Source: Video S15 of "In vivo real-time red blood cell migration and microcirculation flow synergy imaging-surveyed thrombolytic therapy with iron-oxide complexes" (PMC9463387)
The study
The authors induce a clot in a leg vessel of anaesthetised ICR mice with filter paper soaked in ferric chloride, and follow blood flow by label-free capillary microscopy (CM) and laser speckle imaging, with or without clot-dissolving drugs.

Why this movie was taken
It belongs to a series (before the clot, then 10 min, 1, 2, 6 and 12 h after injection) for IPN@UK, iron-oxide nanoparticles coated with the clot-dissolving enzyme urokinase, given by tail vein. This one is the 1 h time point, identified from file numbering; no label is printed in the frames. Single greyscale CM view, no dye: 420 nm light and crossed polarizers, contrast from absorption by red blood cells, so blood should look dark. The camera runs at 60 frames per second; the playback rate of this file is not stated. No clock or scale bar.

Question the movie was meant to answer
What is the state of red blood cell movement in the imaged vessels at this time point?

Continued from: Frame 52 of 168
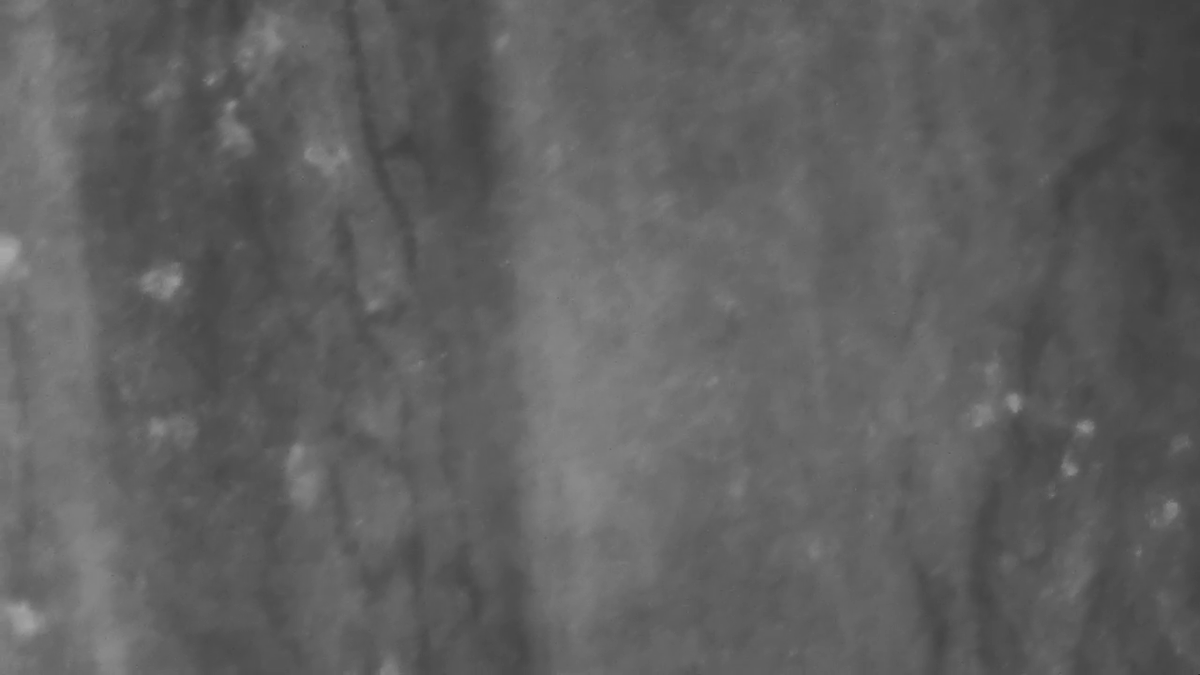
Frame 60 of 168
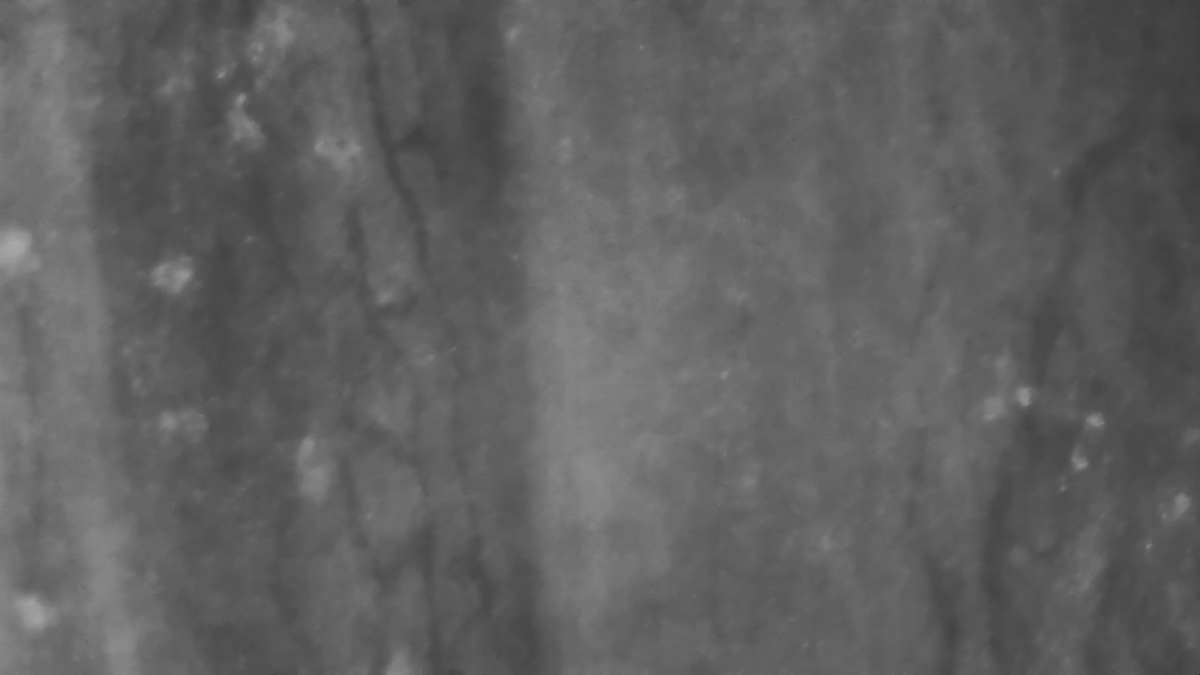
The limb tissue keeps creeping obliquely in the direction it was already moving, in small, fairly even steps without a pause or reversal, and the red cells again show no transport of their own. The surface spots, the broad band's edges and both small vessels share nearly the same displacement, including its smaller part along the vessels. Slow drift or one phase of a breath would both fit.

By the end, the fine vessel and its side branch are crisp again, and the thin network further along and the far-side vessel are easier to trace. Surface detail sharpens too, so this is better resolution rather than refilling with red cells. The dark junction and the network's branch points hold their places, and no gap or dense segment moves between them. This adds modest support for stalled or very slow blood, but an even moving column remains possible, so urokinase's effect still cannot be judged.

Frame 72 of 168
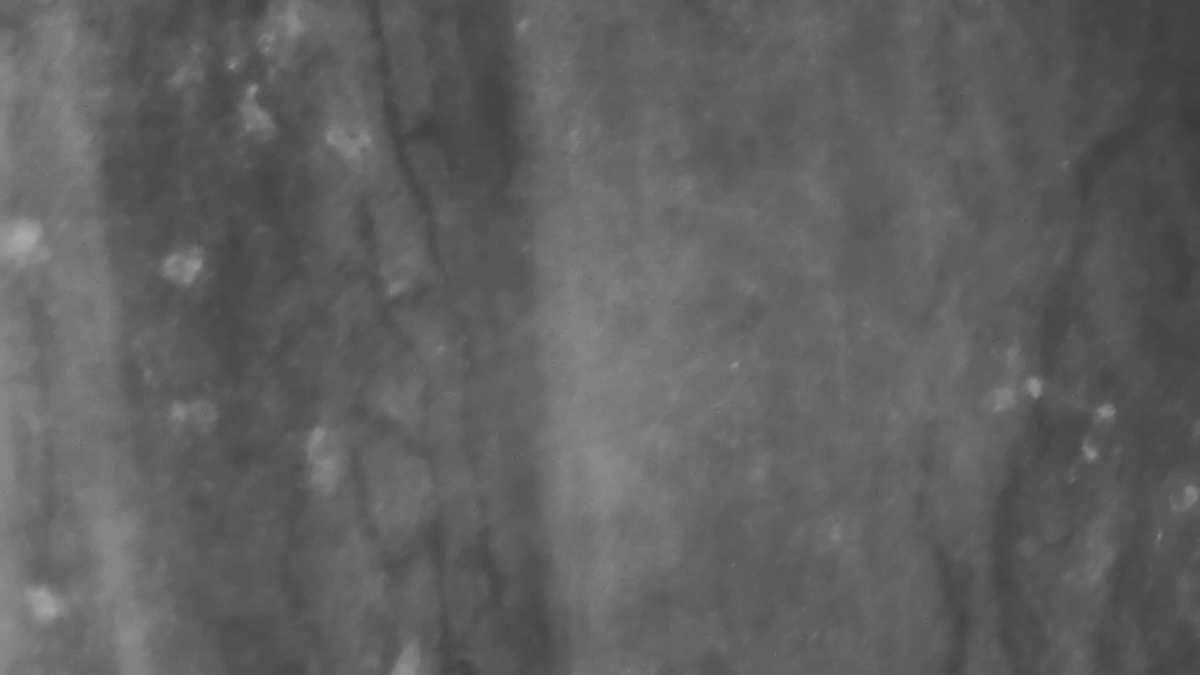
The limb tissue creeps, then speeds up obliquely as one piece, and the red cells still show no transport of their own. The shift is slight until about frame 68 and faster through frame 72, with no reversal. It has nearly equal parts across and along the vessels, but the fine vessel's dark junction, the far-side vessel and the surface spots share both, so the lengthwise part is not flow. A dark patch entering at the edge of view beside the thin network fits this shift and is not evidence of arriving red cells.

During the slow phase, no gap or dense segment leaves the junction or crosses the network. If these are consecutive camera frames, the interval lasts about 0.2 s, and no pulsatile motion is resolved. That is weak evidence: a mouse under ketamine and xylazine can have a heart rate near 200 per minute, about 0.3 s per beat (PMC10911610), so this may not cover a full beat, and small vessels damp the pulse. Stalled blood remains modestly favoured, while an even moving column is still possible.

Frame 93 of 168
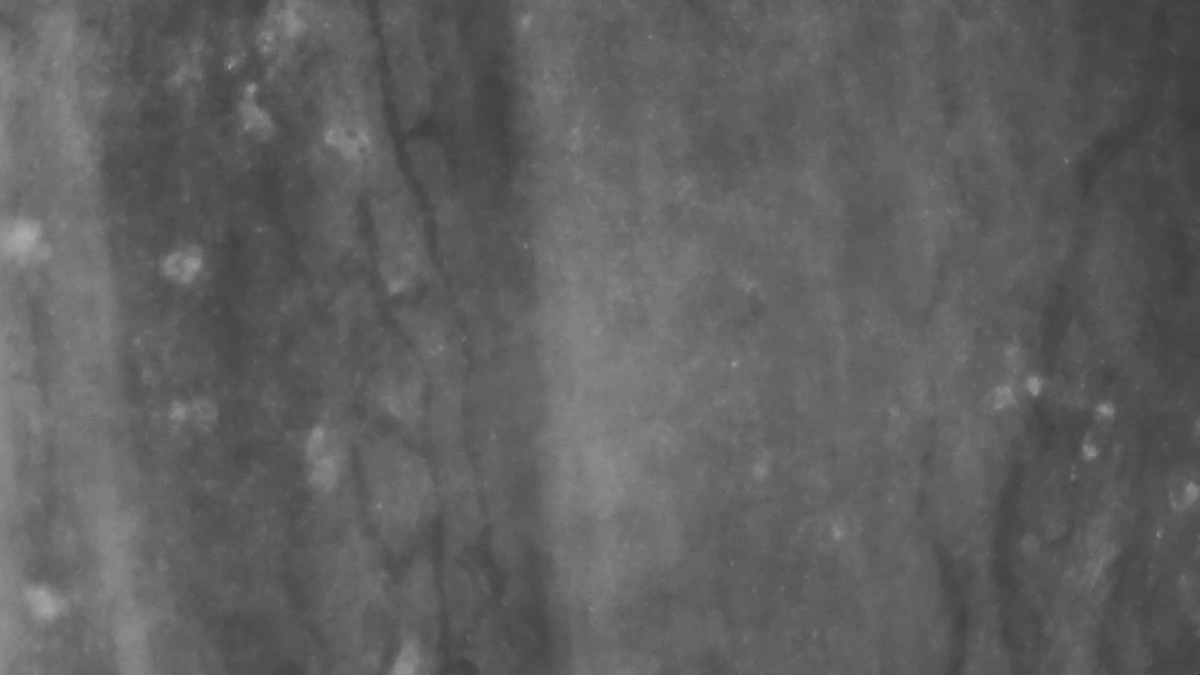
The limb tissue comes to rest and stays almost still through frame 93, giving the longest quiet view of the blood so far, and the red cells still show no transport. The faster slide before frame 72 has ended by about frame 75, and the surface spots, band edges and both small vessels then barely shift. Movement followed by a long rest suits the pause between breaths in an anaesthetised mouse, but drift that stopped would look similar.

The fine vessel, its dark junction and the thin network are crisper, as is the surrounding tissue, so lost motion blur explains this rather than refilling. No gap or dense segment advances along any of them, and the pattern of darker and paler stretches along each vessel stays fixed. At the camera rate, this rest would last about 0.3 s, one or more heartbeats depending on the anaesthetic (PMC10911610), so slow flow with visible gaps becomes less likely. Stalled blood gains support, but a fast, even column of cells could still escape detection, and urokinase's effect remains unjudged.

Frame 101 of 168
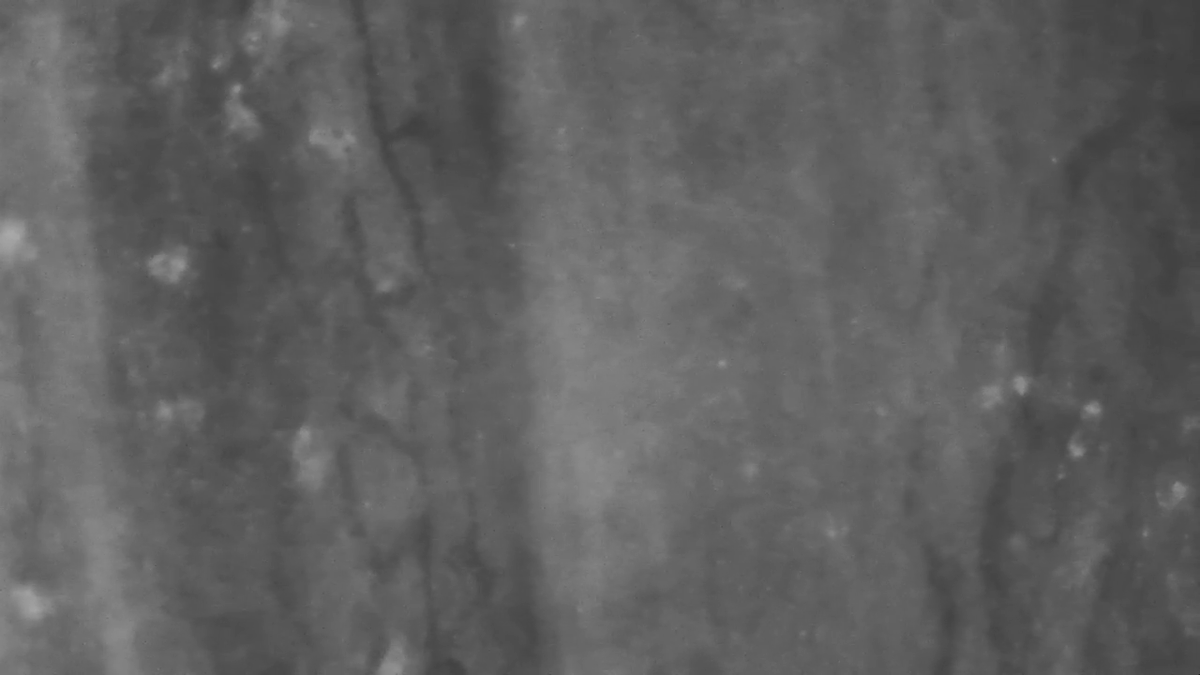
The limb tissue's quiet spell ends: it rests until about frame 96, then slides nearly straight across the vessels through frame 101, in two short bursts. This sideways movement runs opposite to the slide before the rest, so the limb has turned again. A slide, a rest and a return would suit breathing, but the previous turn came more than 50 frames earlier and the one before that only about 17 frames earlier still, so the spacing is irregular.

This slide has almost no lengthwise part, so red cells moving along a lumen should stand out from it. None do: the fine vessel's dark junction, the neighbouring short line and the far-side vessel keep their places relative to the surface spots, and no gap or dense segment advances. The fine vessel softens a little along with nearby tissue texture, so blur explains it better than loss of red cells.

The blood still looks stalled or very slow, as in the earlier rest. This short interval adds little, because an even moving column would look the same, so reperfusion after urokinase remains unproven.

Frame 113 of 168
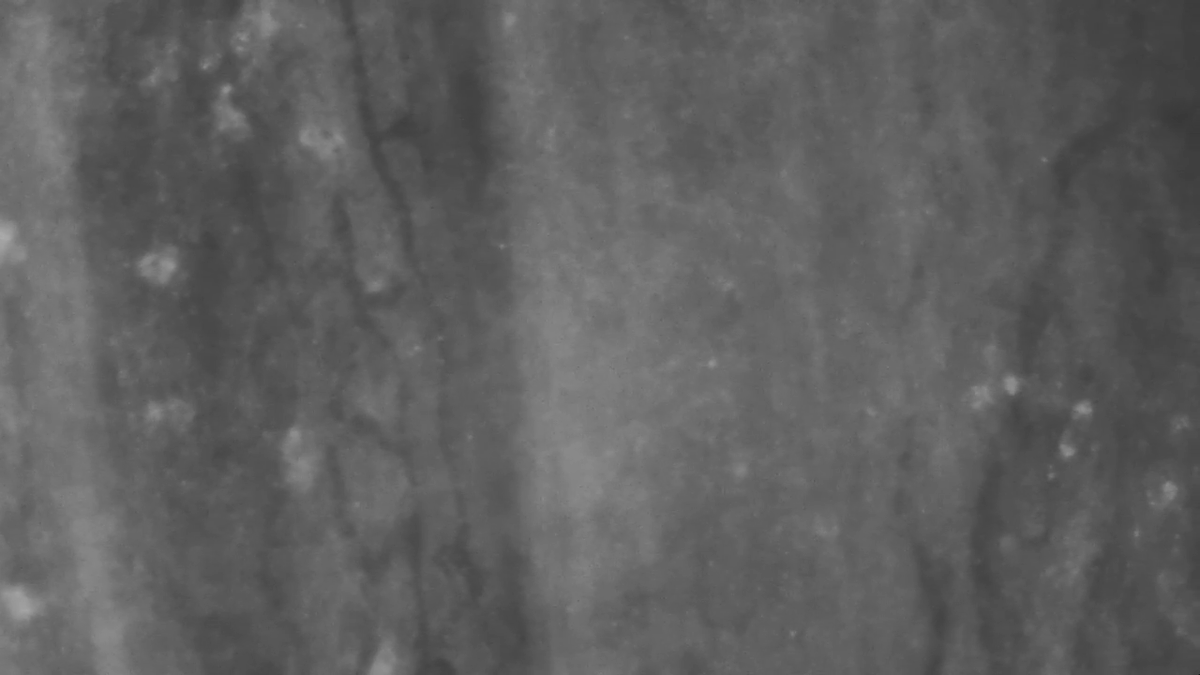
The limb tissue keeps returning straight across the vessels, and the red cells still show no transport of their own. After a brief near-pause around frame 104 the tissue moves at an almost even pace until about frame 110, then slows through frame 113, without reversal. The surface spots, band edges and both small vessels share the movement, so a slow phase of breathing or postural drift remains the probable cause.

Because lengthwise movement is almost absent and blur is modest, cells advancing along a lumen should be easier to detect here than during the oblique shifts. The fine vessel nevertheless stays continuously dark, its side-branch junction and the network's branch points hold their places, and no gap or dense segment passes between them. This repeats the result of the long rest and weakens slow, gapped flow a little further. Stalled blood remains favoured, but a fast, even column is not excluded, so urokinase's effect is still unjudged.

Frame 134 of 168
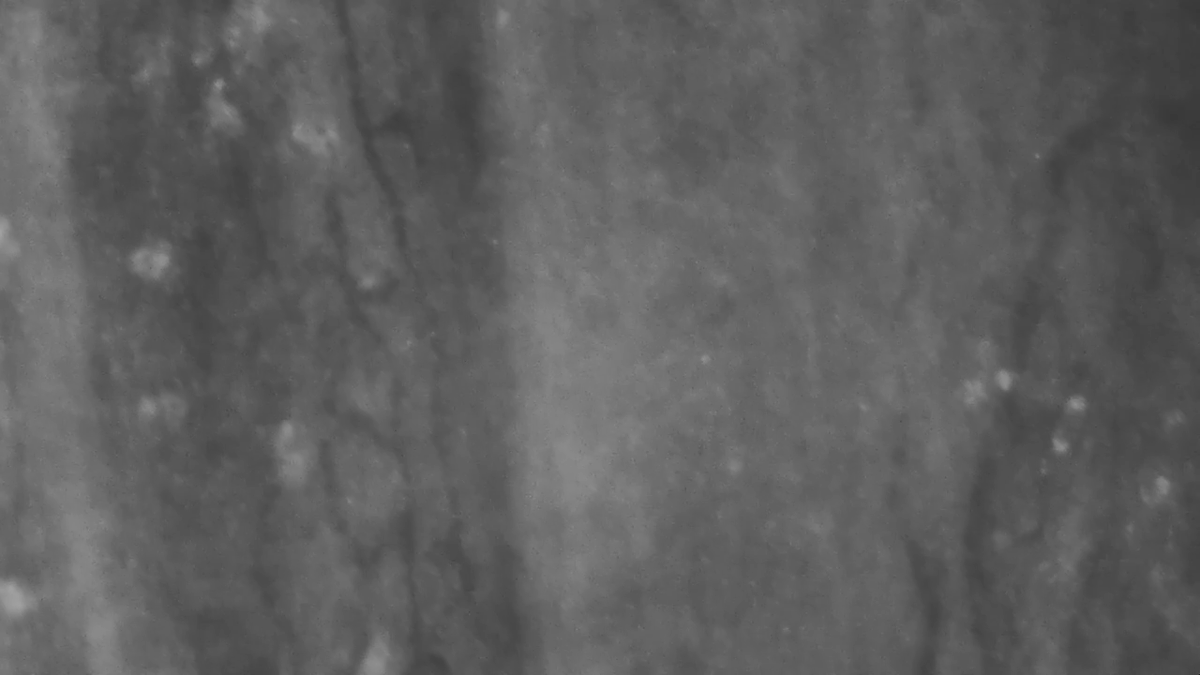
The limb tissue rests almost completely from about frame 118 to 131, then shifts obliquely as one piece by frame 134, and the red cells still show no transport of their own. This second long rest ends with the sideways movement continuing in the same direction, whereas the limb turned during the first, so the two rests are not the same phase of one cycle. Faster movement began near frames 70, 97 and 132, but earlier steps came closer together. Breathing may contribute, yet no regular rhythm is shown.

With the tissue still, the fine vessel stays continuously dark, its side-branch junction and the network's branch points hold their places, and no gap or dense segment advances. The uneven darkness along the fine vessel nearly matches that of the first rest, so what is seen there is fixed rather than flowing past. Red cells therefore appear to remain in the small vessels without resolved flow, again favouring stalled or very slow blood. The last shift has a lengthwise part, but surface spots share it. A fast, even column still cannot be excluded, so urokinase's effect remains unjudged.

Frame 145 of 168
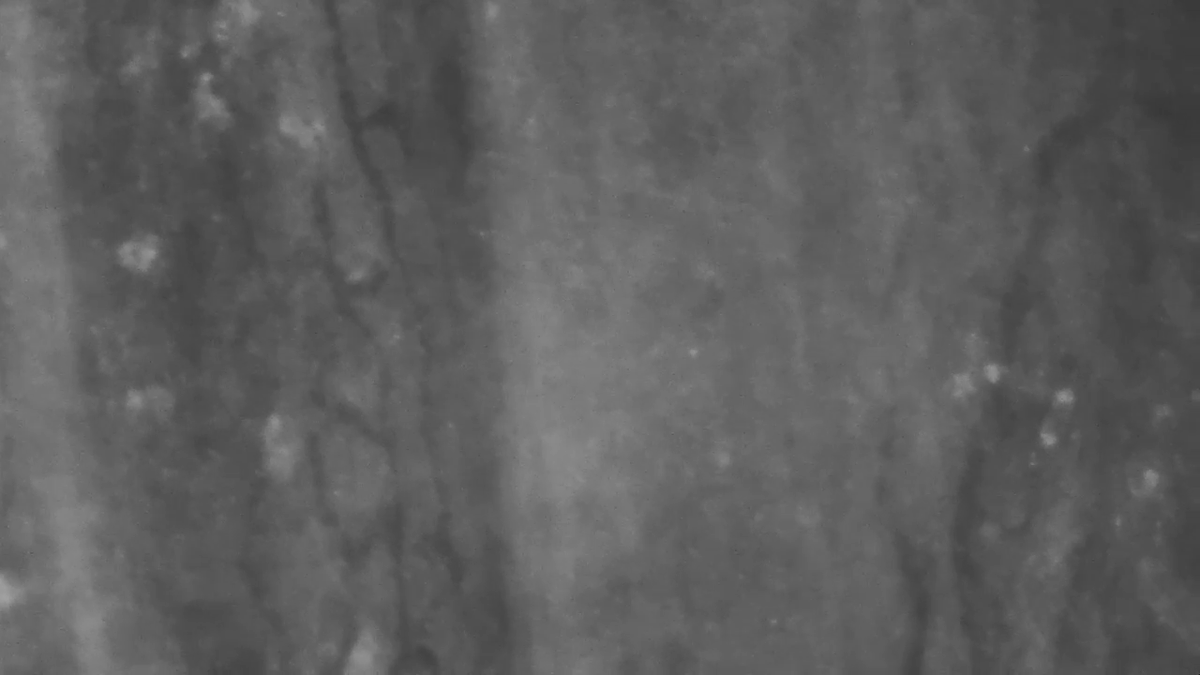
The limb tissue finishes the step begun near frame 132, moving about equally along and across the vessels until frame 138. It then creeps mostly sideways before stepping faster in the same direction between frames 143 and 145. The red cells again show no transport of their own. Surface spots, the band's edges, the fine vessel's side-branch junction and the far-side vessel share nearly the same displacement, including its lengthwise part, so this is bulk motion.

This new step comes only about 12 frames after the last one, well short of the preceding spacings of about 27 and 35 frames. That further weakens the case for a regular breathing rhythm; irregular breaths, small limb movements or intermittent drift would all fit.

During the slow creep, the fine vessel stays continuously dark, the network's branch points hold their places, and no gap or dense segment passes between them. Red cells therefore probably still occupy these small vessels without resolved flow. Stalled or very slow blood remains favoured over a fast, even column, but neither is proven, and urokinase's effect cannot be judged.

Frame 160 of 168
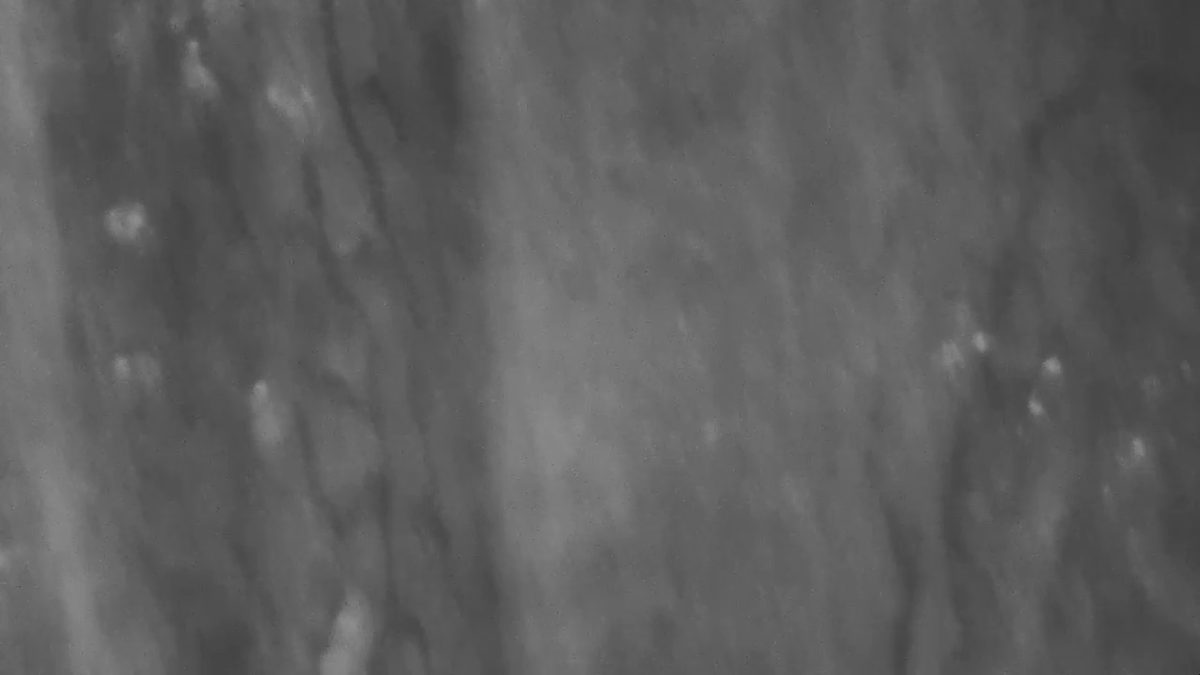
The limb tissue creeps until about frame 157, then slides abruptly by frame 160, mainly along the vessels rather than across them. The red cells still show no transport of their own. Surface spots over the band and beside the far-side vessel move in the same direction by broadly similar amounts, so this lengthwise shift, the kind most easily mistaken for flow, is bulk movement. A breath or a limb twitch could drive it; it comes about 15 frames after the last faster step and is several times larger.

During the creep, the fine vessel's side-branch junction and the network stay fixed to the tissue, and no gap or dense segment advances. At the end, the short arm that joins the side branch to the fine vessel nearly fades, while the branch's dark outer part and the fine vessel, which runs roughly along the motion, stay dark. Directional blur explains this better than red cells leaving the branch. Stalled or very slow blood remains favoured, with a fast, even column still possible.

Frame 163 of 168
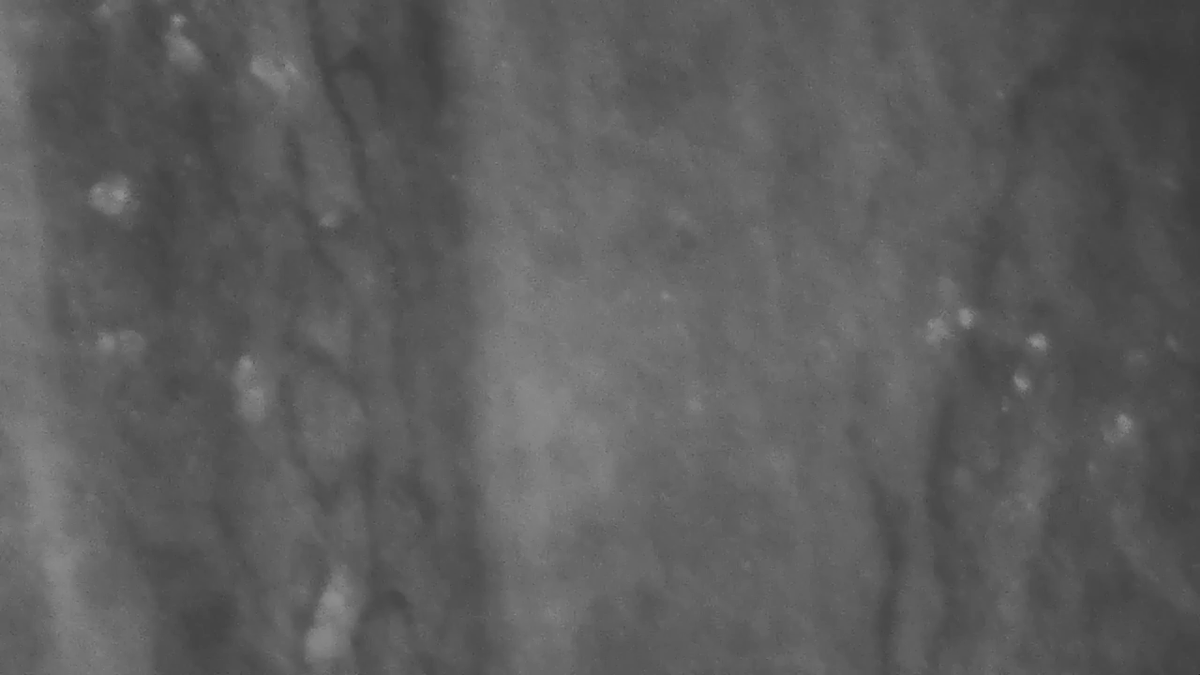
The limb tissue's lengthwise slide slows over these three steps while its sideways part stays about even, and the red cells still show no transport of their own. Surface spots over the band and beside the far-side vessel shift together, so the whole tissue is settling, probably after a breath or limb twitch, with no reversal yet.

As the slide slows, the short arm joining the side branch to the fine vessel reappears in its old place. This supports blur as the reason it faded at frame 160, not red cells leaving and returning. Meanwhile, the fine vessel beyond the branch looks fainter and less continuous, but lengthwise streaks in the pale tissue fade too. The earlier slide probably smoothed features running along it, so an unbroken dark line in such frames is poor evidence of an unbroken red cell column.

No gap or dense segment visibly advances. Stalled or very slow blood remains favoured from the earlier rests, and urokinase's effect remains unjudged.

